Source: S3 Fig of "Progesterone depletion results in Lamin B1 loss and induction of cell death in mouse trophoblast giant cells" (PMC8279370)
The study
The authors differentiate mouse trophoblast stem cells in culture into trophoblast giant cells, which are large polyploid placental cells that copy their DNA repeatedly without dividing. They study the nuclear structure of these cells, the nuclear lamina protein Lamin B1, and how the cells are maintained over time, including the effect of progesterone.

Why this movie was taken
It follows the morphology of living cells late in differentiation. Stem cells (from a C57BL/6N × DBA/2N blastocyst) were cultured without FGF4 for 6 days to induce differentiation, then filmed on a Keyence BZX-700 microscope with an incubation system. No drug, knockdown or added hormone is mentioned for this movie. It is a single greyscale panel that looks like transmitted light, with no fluorescent marker. Frames were taken every 15 min, stated as days 6 to 9 of differentiation; the file has 257 frames, about 64 h at that interval. No clock or scale bar is visible in the frames seen.

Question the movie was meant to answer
How do the shape, size and behaviour of individual cells change, if at all, over this period?

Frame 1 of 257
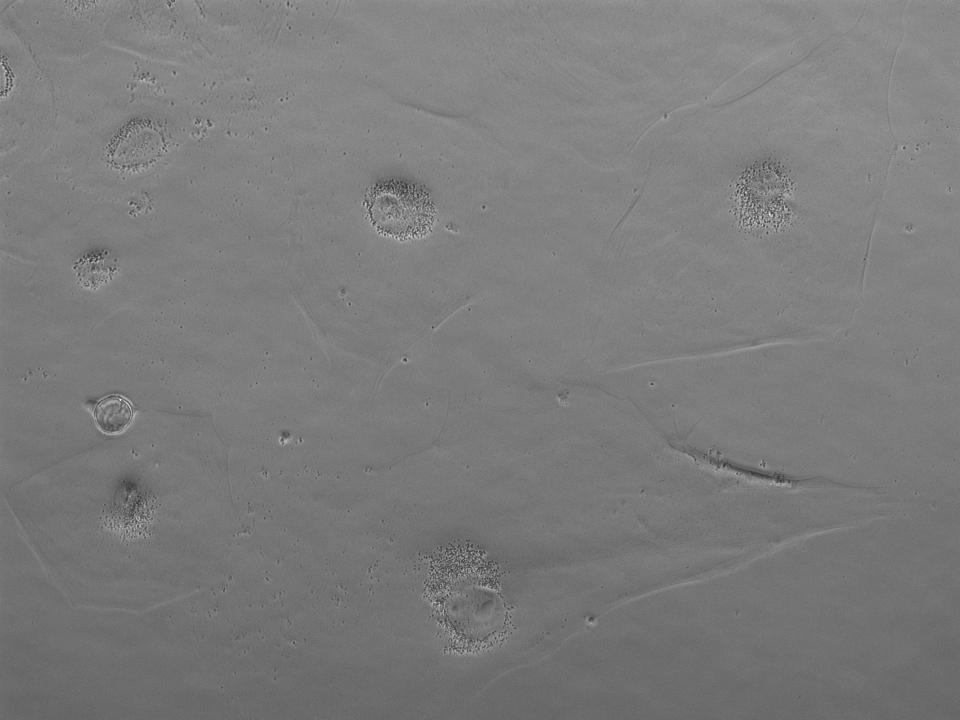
These are trophoblast giant cells six days after FGF4 withdrawal. In other work, losing FGF4 makes trophoblast stem cells leave the mitotic cycle and endoreduplicate: they copy their DNA without dividing, so nucleus and cytoplasm grow together. In the placenta such cells invade, remodel maternal blood spaces and secrete hormones.

Most cells here already have that mature form. Each has spread into an extremely thin sheet, its margin visible only as faint, straight or gently curved edges, some pulled taut between corners that are probably adhesion sites. Organelles crowd around the nucleus, where dense refractile granules, perhaps lipid droplets or lysosomes, form a collar; in the lowest large cell the oval nucleus shows clearly inside it. Unlabelled contrast cannot identify the granules or measure ploidy.

Two structures differ. A narrow dense spindle runs along the upper edge of the large lower cell and tapers to the same tip, so it is either that cell's own thickened, folded rim or a separate, poorly spread cell. A small round cell beside the polygonal cell at the left, still held by short pointed processes, has little attachment; it could be re-attaching, detaching, dying or, less likely in this population, dividing.

The movie asks whether these spread, non-dividing cells hold their shape over the next 64 hours, or move, enlarge, retract or die. One frame cannot yet tell.

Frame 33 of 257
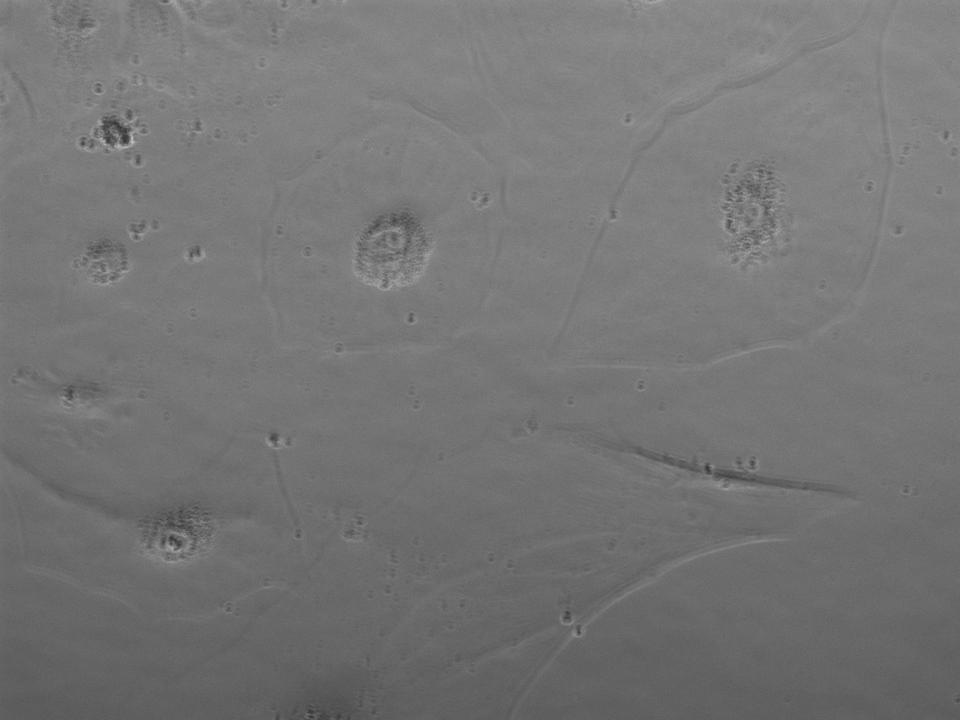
The giant cells stay large and undivided over these eight hours, but they are far from static. The lowest cell moves its nucleus and granule collar steadily away from its tapered end until they almost leave the field. That tail stays stretched, with a more concave margin and a partly withdrawn tip, as expected if actomyosin pulls against remaining adhesions. The dense spindle along its upper side lengthens into one continuous rim of the tail, so it is probably the cell's own thickened margin, though a slender cell lying there is still possible. The central cell changes from an angular to a rounder outline, then regains a straight lower edge, so it probably releases and remakes attachments. The polygonal cell at the left also shifts its nucleus and redraws its borders.

The small round cell begins to spread within half an hour, loses its refractile body over the next hour or so and then elongates, so it was re-attaching rather than dying; no second daughter is evident. By contrast, the upper-left cell with the clear oval nucleus looks unchanged for the first hour and then collapses into a dense clump within 15 minutes, at about 1.25 hours. Particles gather around the clump and it never respreads, so it probably died. Focus drift prevents interpretation of granule texture.

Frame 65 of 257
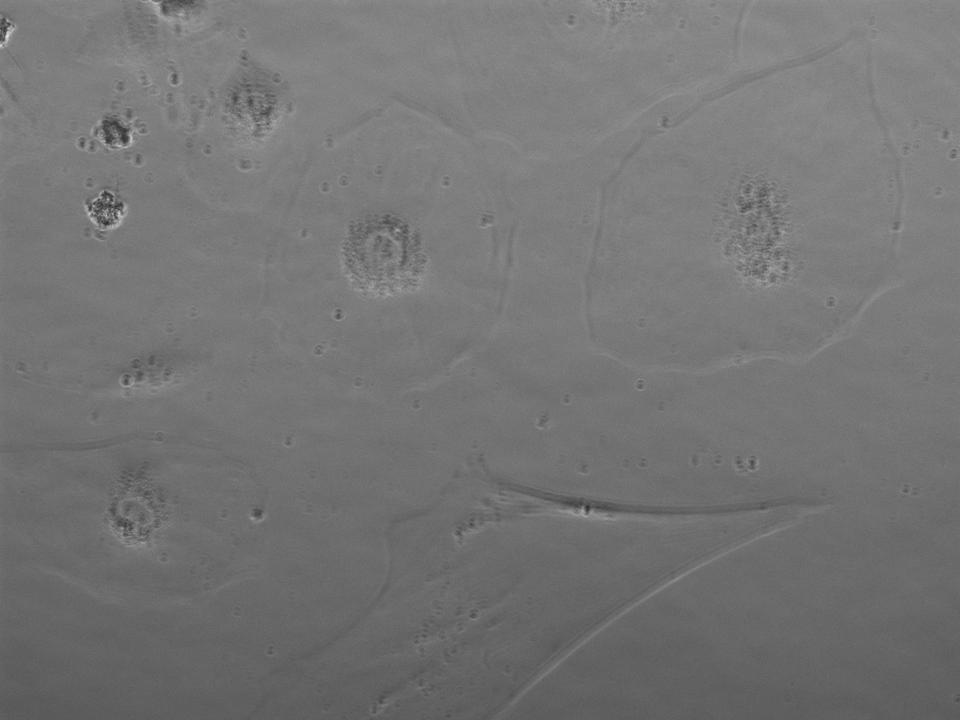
The field loses two more giant cells while their neighbours keep remodelling their edges. The first has moved in at the upper-left corner. About 2.5 hours into this interval its broad granule collar collapses within 15 minutes into a refractile mass; 15 minutes later a rounded mass, probably the same one, sits at the field edge, so little adhesion seems to have held it. The second, below the older dead clump, holds a broad collar for over five hours, then also collapses within 15 minutes and stays compact to the end. Both have probably died; detachment alone is possible. The older clump has not respread, which supports death there. No slow rounding precedes either loss, so adhesion seems to fail all at once. Around the time of the second collapse another giant cell enters from above and moves toward these remnants, perhaps using freed substrate, though nothing shows it was drawn there.

The large right-hand cell releases its pointed corner, and its straight side bows outward; the polygonal left-hand cell also becomes rounder. Adhesion turnover with cortical tension would explain both. The lowest cell's nucleus has left the field, and its trailing sheet narrows behind concave, taut margins. The central and right-hand cells remain broadly spread, and no division is visible.

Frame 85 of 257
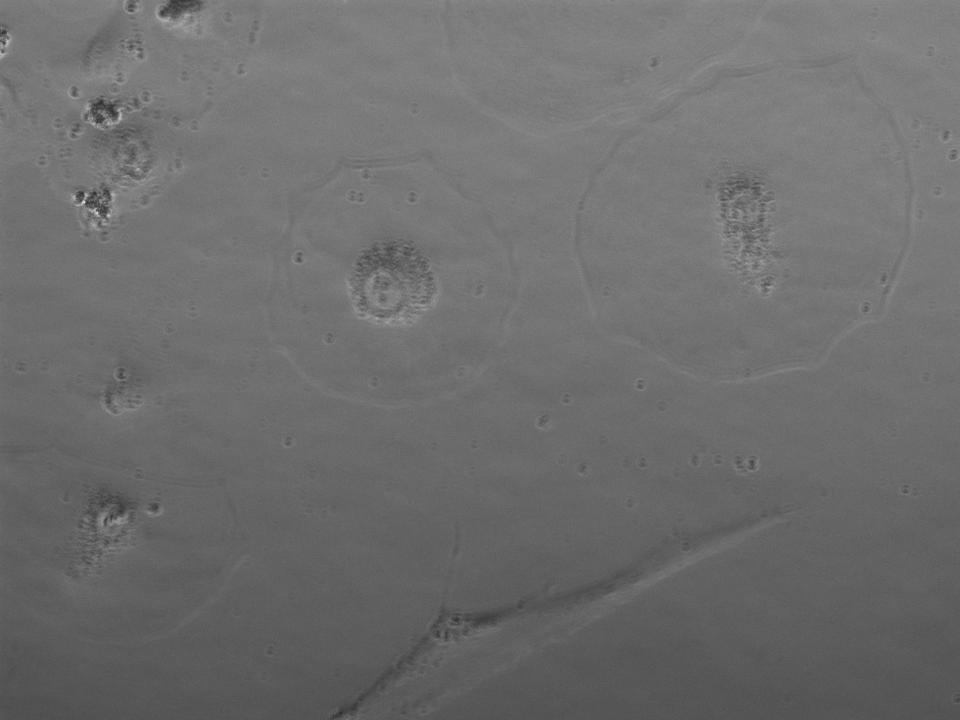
The lowest giant cell is pulling in its long trailing sheet faster than before. Its upper-left anchorage gives way in the second half of these five hours, leaving a thin retraction fibre, and the broad triangle narrows to a taut band still held at its far tip. Actomyosin contraction against a few slowly released adhesions probably drives this, as in other migrating cells.

The giant cell that came from above has moved in between the two collapsed remnants. The lower remnant then deforms and shifts as this cell reaches it, suggesting contact or traction. Trophoblast giant cells are phagocytic in other work, but no uptake is visible here.

The central cell withdraws its upper margin and rounds up, with its granule collar still encircling a nucleus containing bodies that look like nucleoli. The right-hand cell also rounds its outline, while its granules extend to one side of the nucleus, so internal organisation shifts without loss of spreading. No cell divides.

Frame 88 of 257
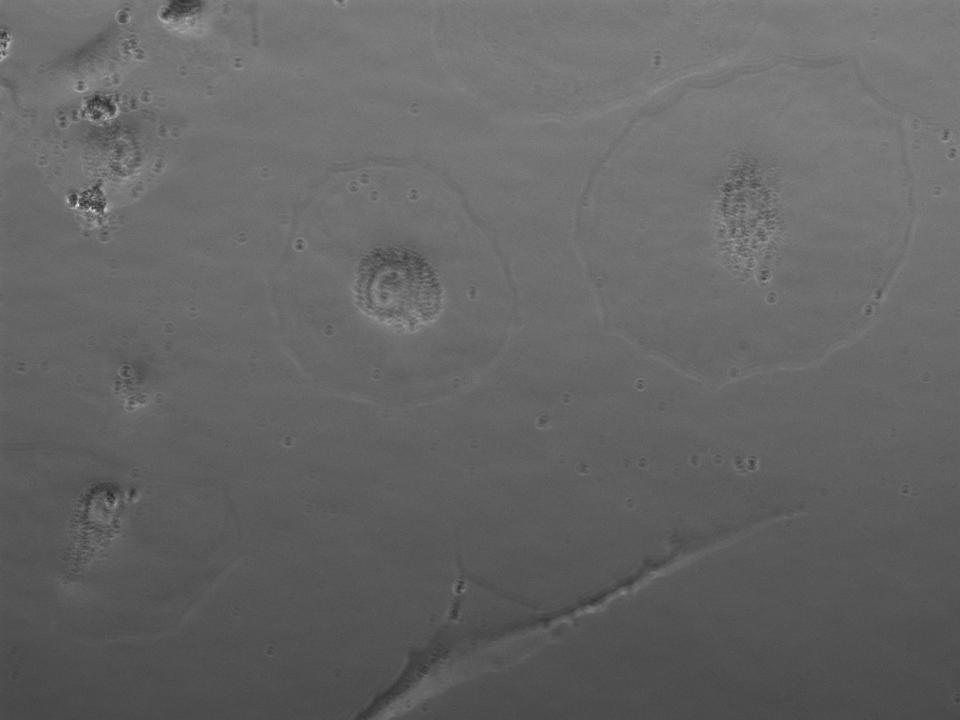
The lowest giant cell keeps reeling in its trailing sheet, and over these 45 minutes the way it lets go changes. The former upper-left anchorage slides toward the cell body, leaving beaded material on its retraction fibre and a second thin strand running back to the tail. Membrane and cytoplasm are probably being stranded where adhesions release late. The tail's smooth edge becomes scalloped, mostly in the last half hour, consistent with membrane bunching or small blebs as the sheet shortens. Its far tip still holds.

The other giant cells make smaller adjustments. The central cell loses its straight, cornered upper margin and becomes almost circular, while its collar shifts slightly with the nucleus. The right-hand cell's granules gather into a broader oval, and its lower edge sharpens to a point, so local pulling continues within a stable spread area. In the left-hand cell, a dense particle moves in beside the nucleus; inward transport, or cortical flow carrying surface debris, could explain this. No further cell collapses or divides.

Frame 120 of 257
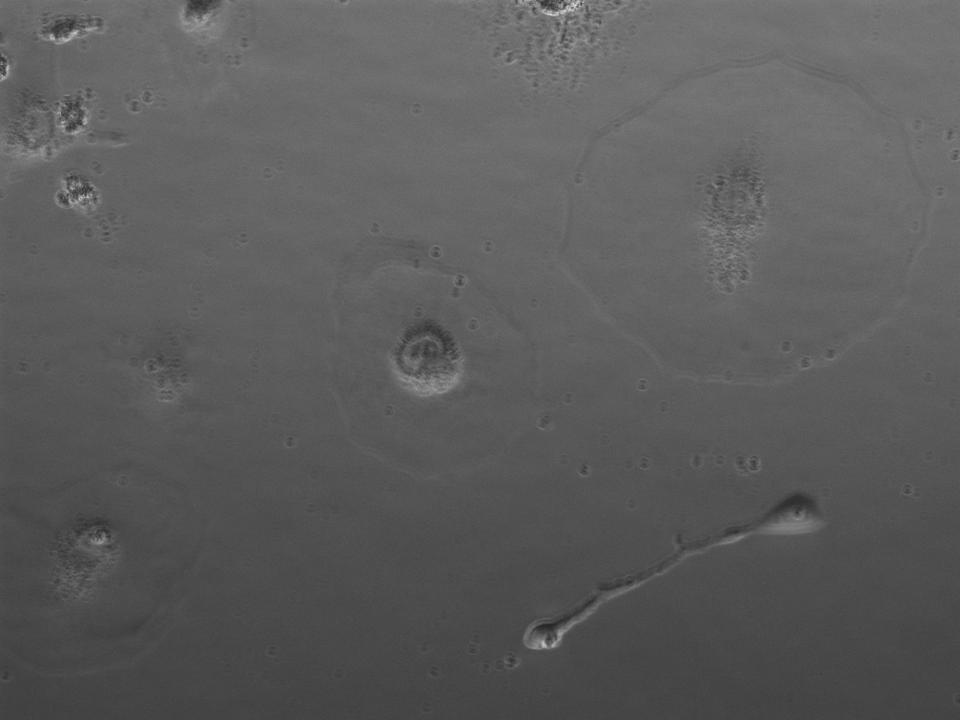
The lowest giant cell loses its tail instead of reeling it in. Over nearly four hours the tail bunches and thins to a single strand, which then parts from the cell, probably because contraction outpaced adhesion release. Freed cytoplasm first bulges at the broken end, then runs outward along the strand within about an hour and later spreads a small fan at the far tip, while the broken end shortens. The piece is therefore still contractile. No nucleus is evident, so it is probably a cytoplast whose own actin still drives protrusion; a separate slender cell cannot be excluded.

Two giant cells are lost. Half an hour in, the broad cell at the top thickens its margin, and 15 minutes later its sheet has gone; a refractile mass and scattered granules remain in place for hours, pointing to death. Another cell at the upper left contracts into a dense, taut band over about four hours before it too collapses within 15 minutes, into a clump on stretched threads. Contraction thus precedes collapse visibly here, but not in the earlier losses.

Survivors stay motile. The central cell withdraws its upper-left margin, then advances its lower one; its nucleus follows and its collar tightens. The cell between the two remnants moves away, trailing a thin process, with no sign it engulfed them. The right-hand cell grows rounder and slightly wider, perhaps using released space. None divides.

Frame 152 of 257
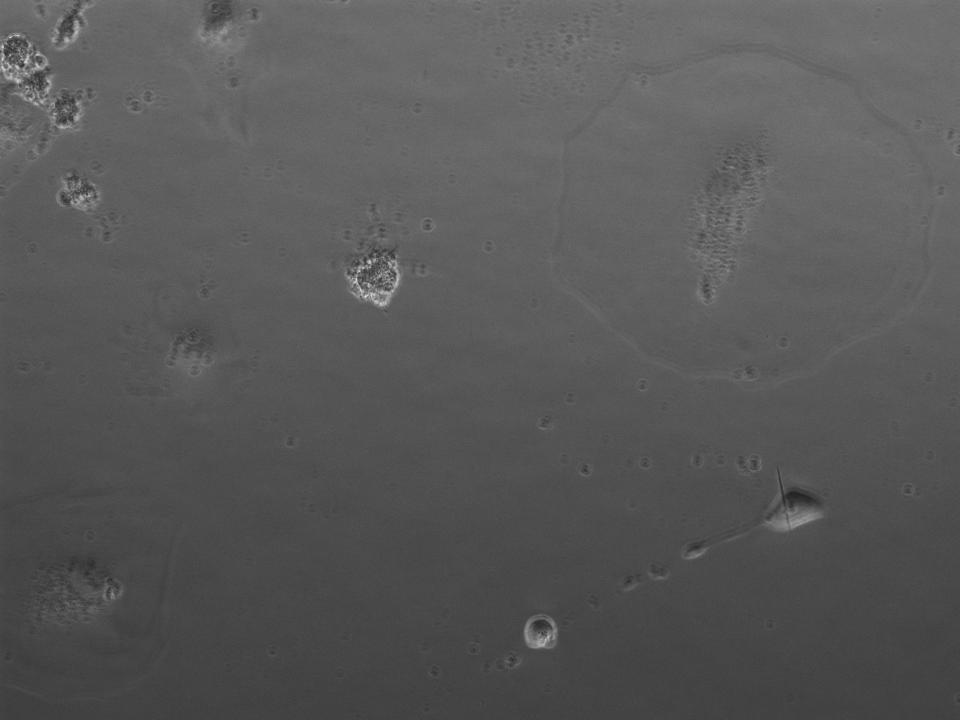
The central giant cell is lost abruptly. It keeps its broad sheet, nucleus and granule collar for just over four hours, its upper-left margin pulled into a corner. Then, within 15 minutes, the whole sheet is gone and a round refractile body sits near that margin, suggesting that contraction hauled the contents toward the last firm adhesions. The body roughens into a coarse clump and never respreads over the next 3.5 hours, so the cell probably died; apoptosis and necrosis cannot be separated here. About seven hours in, a large refractile mass appears just as abruptly among the remnants at the left edge of the field. It may be another cell collapsing there, but most of it lies outside the view.

The severed tail strand thins into a row of beads with barely visible links, resembling the pearling seen elsewhere when membrane tension outweighs cortical support. Its inner end rounds up, while the far fan stays attached for eight more hours, compatible with a surviving cytoplast. The dead cell at the top sheds its refractile mass after about 90 minutes, leaving only adherent granules.

The right-hand giant cell keeps its wide sheet while its granules stretch into a tilted band, perhaps following cytoskeletal tracks. The lower-left cell withdraws its inner margin and shifts its nucleus downward. Neither divides.

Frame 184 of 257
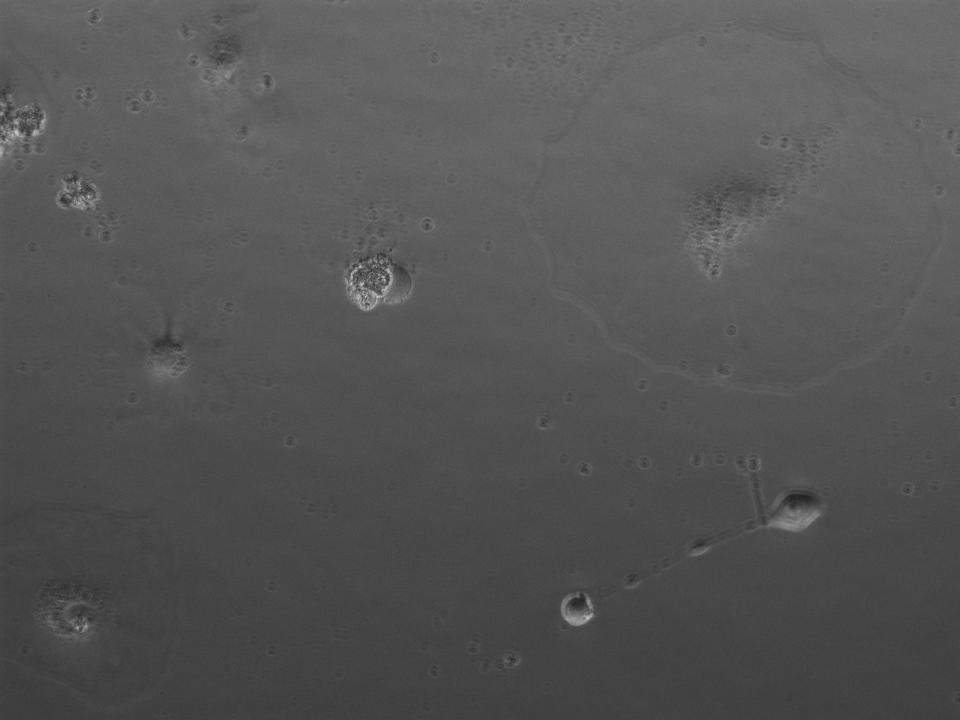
No further giant cell clearly collapses in these eight hours, and the survivors mainly reorganise themselves. The right-hand cell widens slightly, and its straight granule band bends into a denser mass around the probable nucleus, leaving an arm toward the upper margin. Organelles are therefore probably being drawn centrally while the edge still spreads. The lower-left cell keeps its outline, while a dense perinuclear body shifts inward, mostly in the last 90 minutes, and the granules close into a collar again. In the small-bodied cell above it, granules compact and radial folds converge on them late, suggesting rising contraction against a still-attached sheet.

The dead central cell grows a smooth balloon from about a quarter of the way through, then keeps it. This supports membrane failure and swelling, as in late necrosis, over recovery.

The severed tail's rounded end slides toward its thickened outer piece, and thin threads link the beads. The strand is thus probably continuous and still contracting. A straight side strand also joins the outer piece to nearby debris; it may be a process or a foreign fibre, since it first lay across the piece as a thin needle. No cell divides.

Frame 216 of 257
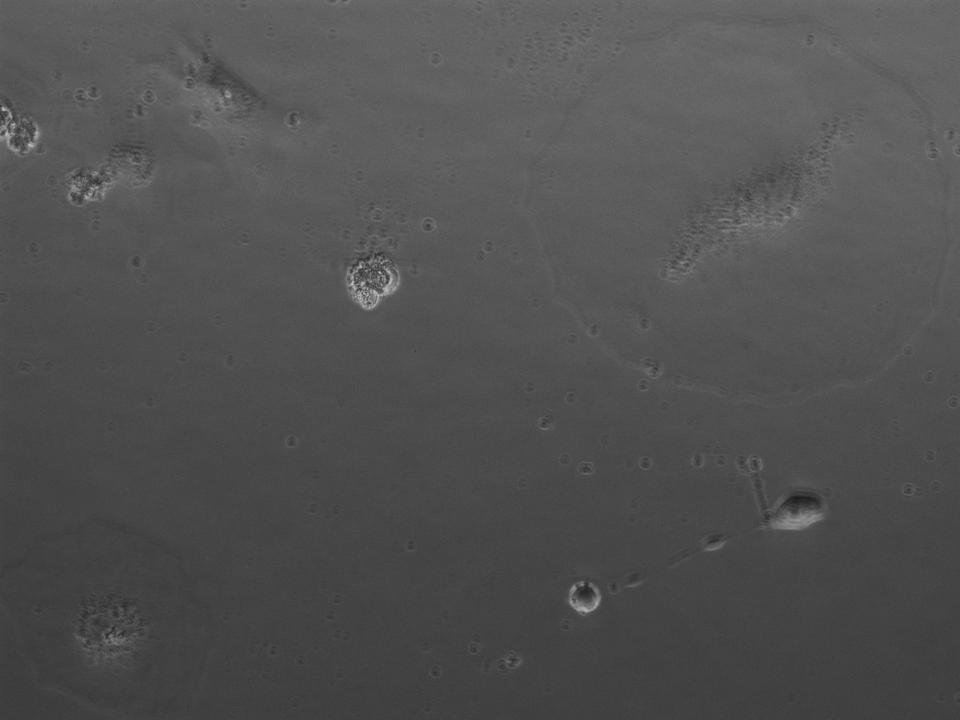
The small-bodied giant cell stops contracting and migrates. For about three hours its body tightens and flattens sideways. It then shows a long, branched process on one side, while the body sets off the opposite way. Within about 75 minutes that process shortens to a stub, probably because the competing front lost adhesion and was retracted. The cell then reaches the nearby dead remnant, which elongates and shifts toward it; nearby particles are also displaced. This suggests adhesion and traction, though uptake remains unproven.

The upper-left cell draws its body into a creased spindle with taut processes, so it is alive and contractile. The right-hand cell again stretches its granules into a long diagonal band while its margin widens slightly, which shows that the central packing was reversible. The lower-left cell shifts its nucleus and inner margin toward the open area.

The dead central cell's balloon shrinks almost away, probably by leakage or rupture. The severed tail's strand thins further. No giant cell newly collapses or divides.

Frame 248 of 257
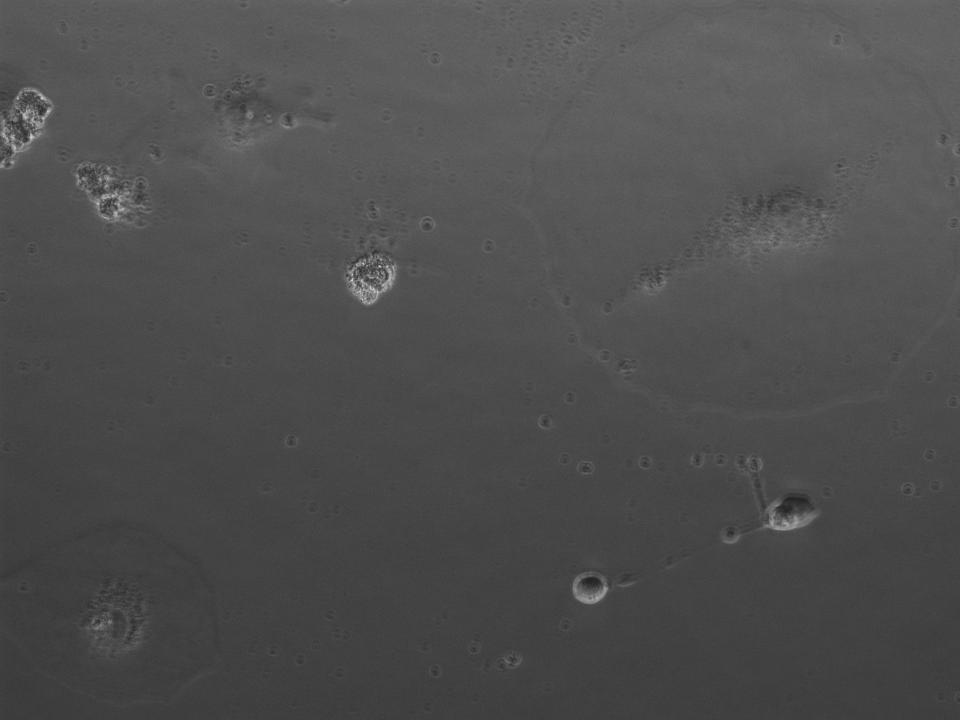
The small-bodied giant cell is lost beside the dead remnant it had reached. Over the first four hours it draws its granules against the remnant, which slides and changes shape, so the cell is probably pulling on it. Radial folds then converge on the pair for about an hour and the sheet draws in. Six hours into the interval the cell collapses within 15 minutes into a joined, refractile clump, which soon becomes lobed. Contraction probably overcame its adhesions. Death is likely given earlier collapses, and the clump has not respread two hours later, but separate cell and remnant boundaries are no longer clear.

The upper-left cell extends opposing processes, then broadens its body and keeps mainly one, so it remains alive. The right-hand giant cell repacks granules around its probable nucleus while a thin arm reaches toward the lower margin; its edge stays widely spread. The lower-left cell shows its oval nucleus more clearly within the collar.

The severed tail's rounded end briefly stretches into a lens and rounds again, while a bead moves toward the outer piece, consistent with continuing tension or transport along the strand. No cell divides.

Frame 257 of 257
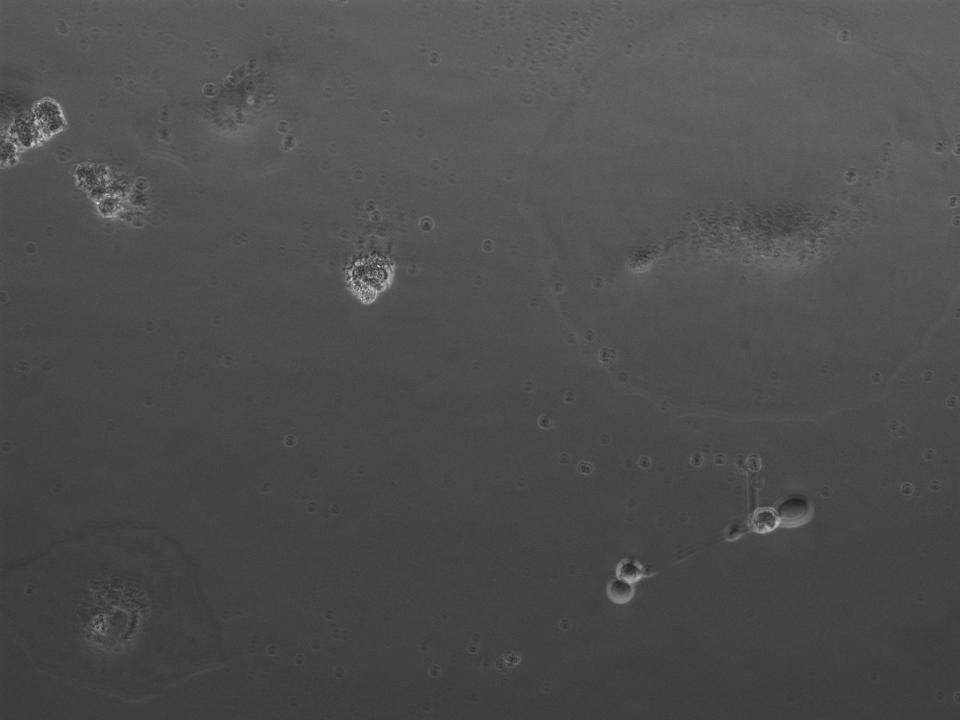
The severed tail is now failing at both ends. Within about 45 minutes its rounded inner end pushes out an elongated lobe, which rounds by 75 minutes into a smooth sphere beside the original body. Over the same period the outer piece sorts into a compact granular body and a clear swelling. Both swellings persist, so these are probably large blebs where membrane has come away from the weakened cortex, as in a dying cytoplast. The inner pair could be mistaken for cytokinesis, but no nuclei or chromosomes are evident.

The upper-left giant cell withdraws its remaining process, mostly in the last half hour, and shows a broader curved sheet, so its contracted spindle form was reversible. The right-hand cell swings its granule band nearly level while its margin stays widely spread, and the lower-left cell barely changes. No collapsed cell respreads, which strengthens the case for death.

Across this field, then, giant cells remodel continually without visible division, and losses come as abrupt collapse.

